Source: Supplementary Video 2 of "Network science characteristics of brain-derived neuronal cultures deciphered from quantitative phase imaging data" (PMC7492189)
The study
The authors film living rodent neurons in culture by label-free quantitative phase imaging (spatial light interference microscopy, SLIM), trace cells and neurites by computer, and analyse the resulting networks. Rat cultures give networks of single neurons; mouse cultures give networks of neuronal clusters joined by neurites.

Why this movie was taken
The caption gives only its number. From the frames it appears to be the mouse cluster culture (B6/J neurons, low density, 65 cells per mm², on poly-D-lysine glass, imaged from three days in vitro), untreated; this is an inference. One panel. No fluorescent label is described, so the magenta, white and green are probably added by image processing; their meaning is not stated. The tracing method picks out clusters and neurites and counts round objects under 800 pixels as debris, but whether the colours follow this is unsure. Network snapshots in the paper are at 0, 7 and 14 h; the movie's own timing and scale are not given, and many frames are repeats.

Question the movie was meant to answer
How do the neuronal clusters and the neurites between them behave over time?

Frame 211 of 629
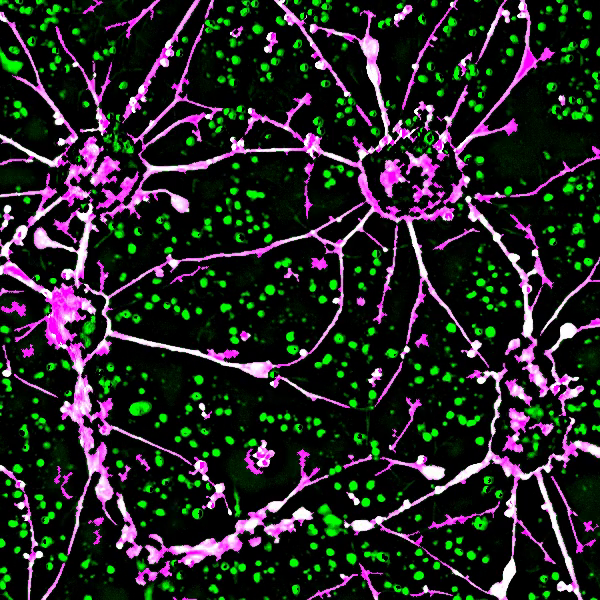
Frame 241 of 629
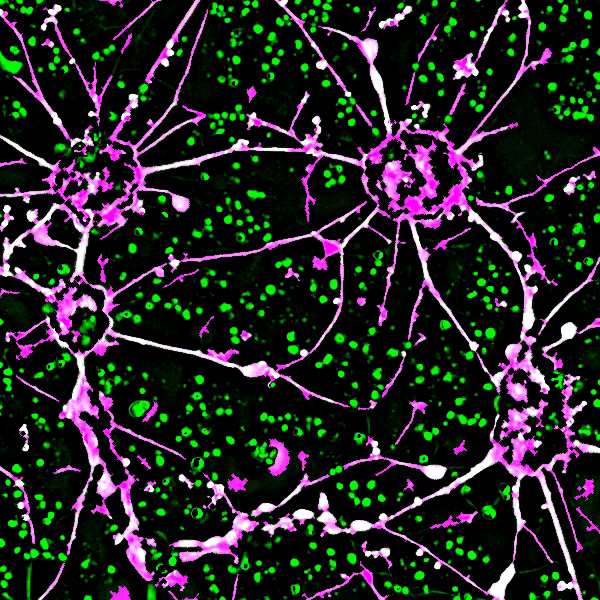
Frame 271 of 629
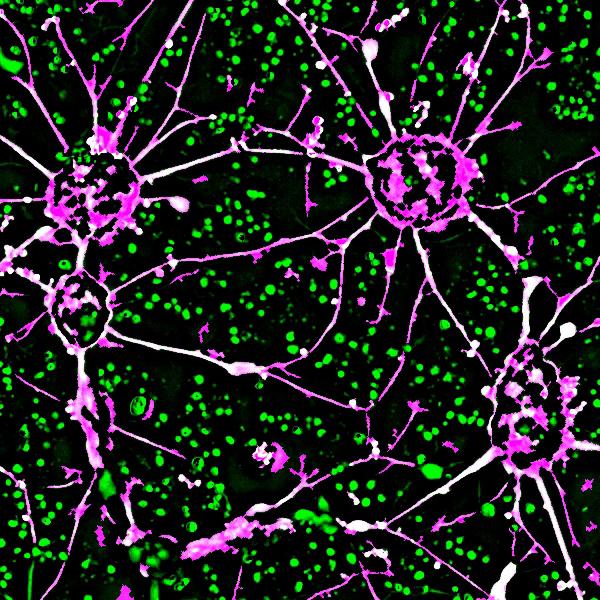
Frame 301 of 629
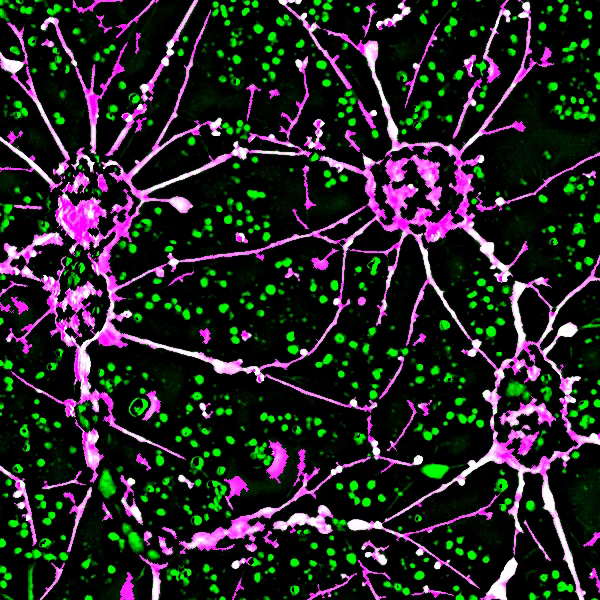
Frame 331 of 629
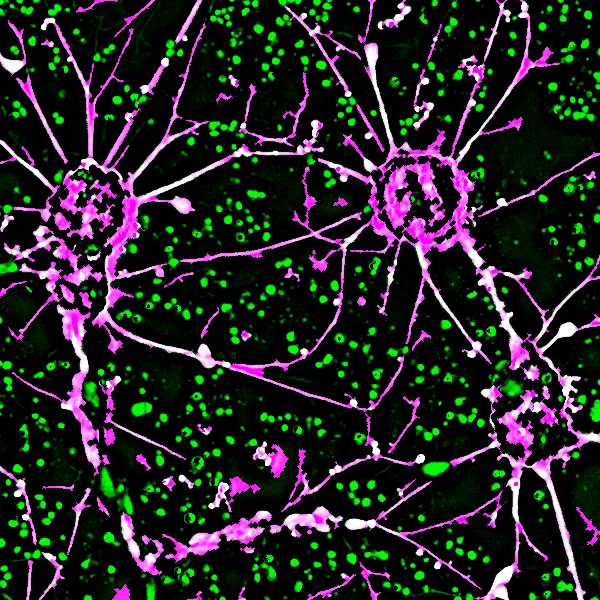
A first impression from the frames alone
A neurite cable between two moving clusters gets longer without obvious thinning, and turns from a straight line into a standing arch. The link starts almost straight. Both clusters then move in broadly the same direction, away from its middle, while that middle holds its place until about frame 391. The link ends as an arch over a wider gap, and earlier notes judged it roughly a fifth longer. A free cable under tension would cut the corner, so the standing arch implies attachment to the glass or to other neurites along its length. The continued width suggests added material (towed growth), or neurite pulled out of the clusters, rather than elastic stretch alone. The shape and lengthening are seen; the mechanism is inferred. Towed axon growth is known from other work.

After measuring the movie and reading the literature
Nerve cable arches, gains a strand, then flattens
In one cable between two moving clumps of mouse neurons, length grew by about a fifth and the cable bent into an arch that later slid down and partly flattened, while a neighbouring strand vanished as the cable's middle thickened, which looks like zipping together; what held the arch and supplied the extra length was not tested.

What this cannot show comes first: no tension, adhesion or dry mass was measured, the images are a processed 8-bit display, and the case is one link in one movie of 21 distinct images.

Seen: the link between the two upper mouse clusters lengthens. Its contour goes from 225 to 268 px between frames 211 and 601, +19%, as its gap widens by 18%, well outside an anchor error of 6-7 px and not due to drift. It bends: arc/chord rises from 1.03 to 1.09 at frame 391, then falls to 1.04. A debris clump carried on the crest descends 9 px up to 391 and 24 px after. So the 'standing arch' holds only roughly to 391; it then slides and partly flattens.

From 241 to 361 a line with two kinks fits better than a smooth curve of equal freedom in 5 of 5 images; at 211 it does not, and by 511-601 the smooth curve is equal or better. Up to 331 the kinks lie near side neurites and debris. I infer sideways holding at a few points, then slip. It is not proof of a taut cable.

'No obvious thinning' is mixed. The middle and right do not thin. A strand above the middle closes from 29.5 to 13 px by frame 331 and is mostly gone at 361-391 while the middle brightens in all three measurements, as zippering would give. But the match to the sum of the two depends on the window, a faint strand is still detected above later, and there is no image between 331 and 361. The outer right segment also brightens (1044 to about 1300-1600) with no merger seen, which favours added or paid-out neurite there. The left arm shows no overall trend with length (slope -0.05, 14 images), yet over its narrow length range one measure falls 12.5-31% depending on frames chosen, so stretch is not excluded there.

Repeats: 1 of 2 links measured shows the full pattern; the other movie cannot test it.

All six main figures and supplementary page 2 were viewed; clusters appear only as network statistics and one segmentation image. The text read says clusters move and join. Zippering under tension (PMC5478281) and bundle fusion with cluster motion (PMC3904852) are known, as is axon stretch with added mass (PMC2975647). What remains is one example of these together: a new case of a known kind, low to modest interest.

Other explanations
Towed growth or neurite pay-out: some axial source is needed for the added length; the outer right segment brightens while lengthening, which favours it there, and the left arm's flat brightness fits weakly. 45% that it contributes. Elastic stretch or thinning: contradicted in the right arm, not excluded in the left (a check's drops of 12.5-31%). 25% that it contributes in the left arm. Strand retracts rather than merges, and the link thickens for another reason: no intermediate image between 331 and 361. 25%. Uniform glue to glass: disfavoured by kinks and by the slide; distributed drag on the late smooth curve is possible. 20%. Full replacement by another neurite: 5%; the carried clump is continuous, though the late middle is probably composite. Drift or display scaling: 2%. These are contributions and may overlap.

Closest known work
Nearest: PMC5478281 (opened at keyword passages): axon shafts of mouse olfactory explants zipper under adhesion and tension, with entangled vertices and pulling side protrusions. Same: strand merger at vertices; differs: no arched link between two moving clusters in passages read. PMC3904852 (opened): locust cultures, tension straightens neurites, moves neurons into clusters and fuses parallel neurites into thicker bundles; differs: daily whole-culture images. PMC2975647 (opened): towed sensory axons stretch with added mass against substrate adhesion. PMC4547500 (opened): stretch-grown axons, straight and taut. PMC6783273 (opened): clustering and fasciculation in rat cultures. Left as new: only the time course of these together on one link.

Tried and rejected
Automatic cluster segmentation failed, so ends are hand-placed with jitter error. Drift and brightness scaling rejected. My earlier statement that brightness matches the sum of two strands is withdrawn as exact: it depends on the window. My earlier 'left arm lengthens without clear dimming' is narrowed: it depends on start frame. Zippering as explanation of the whole right arm rejected: outer segment brightened without a seen merger. Second link rejected as a repeat.

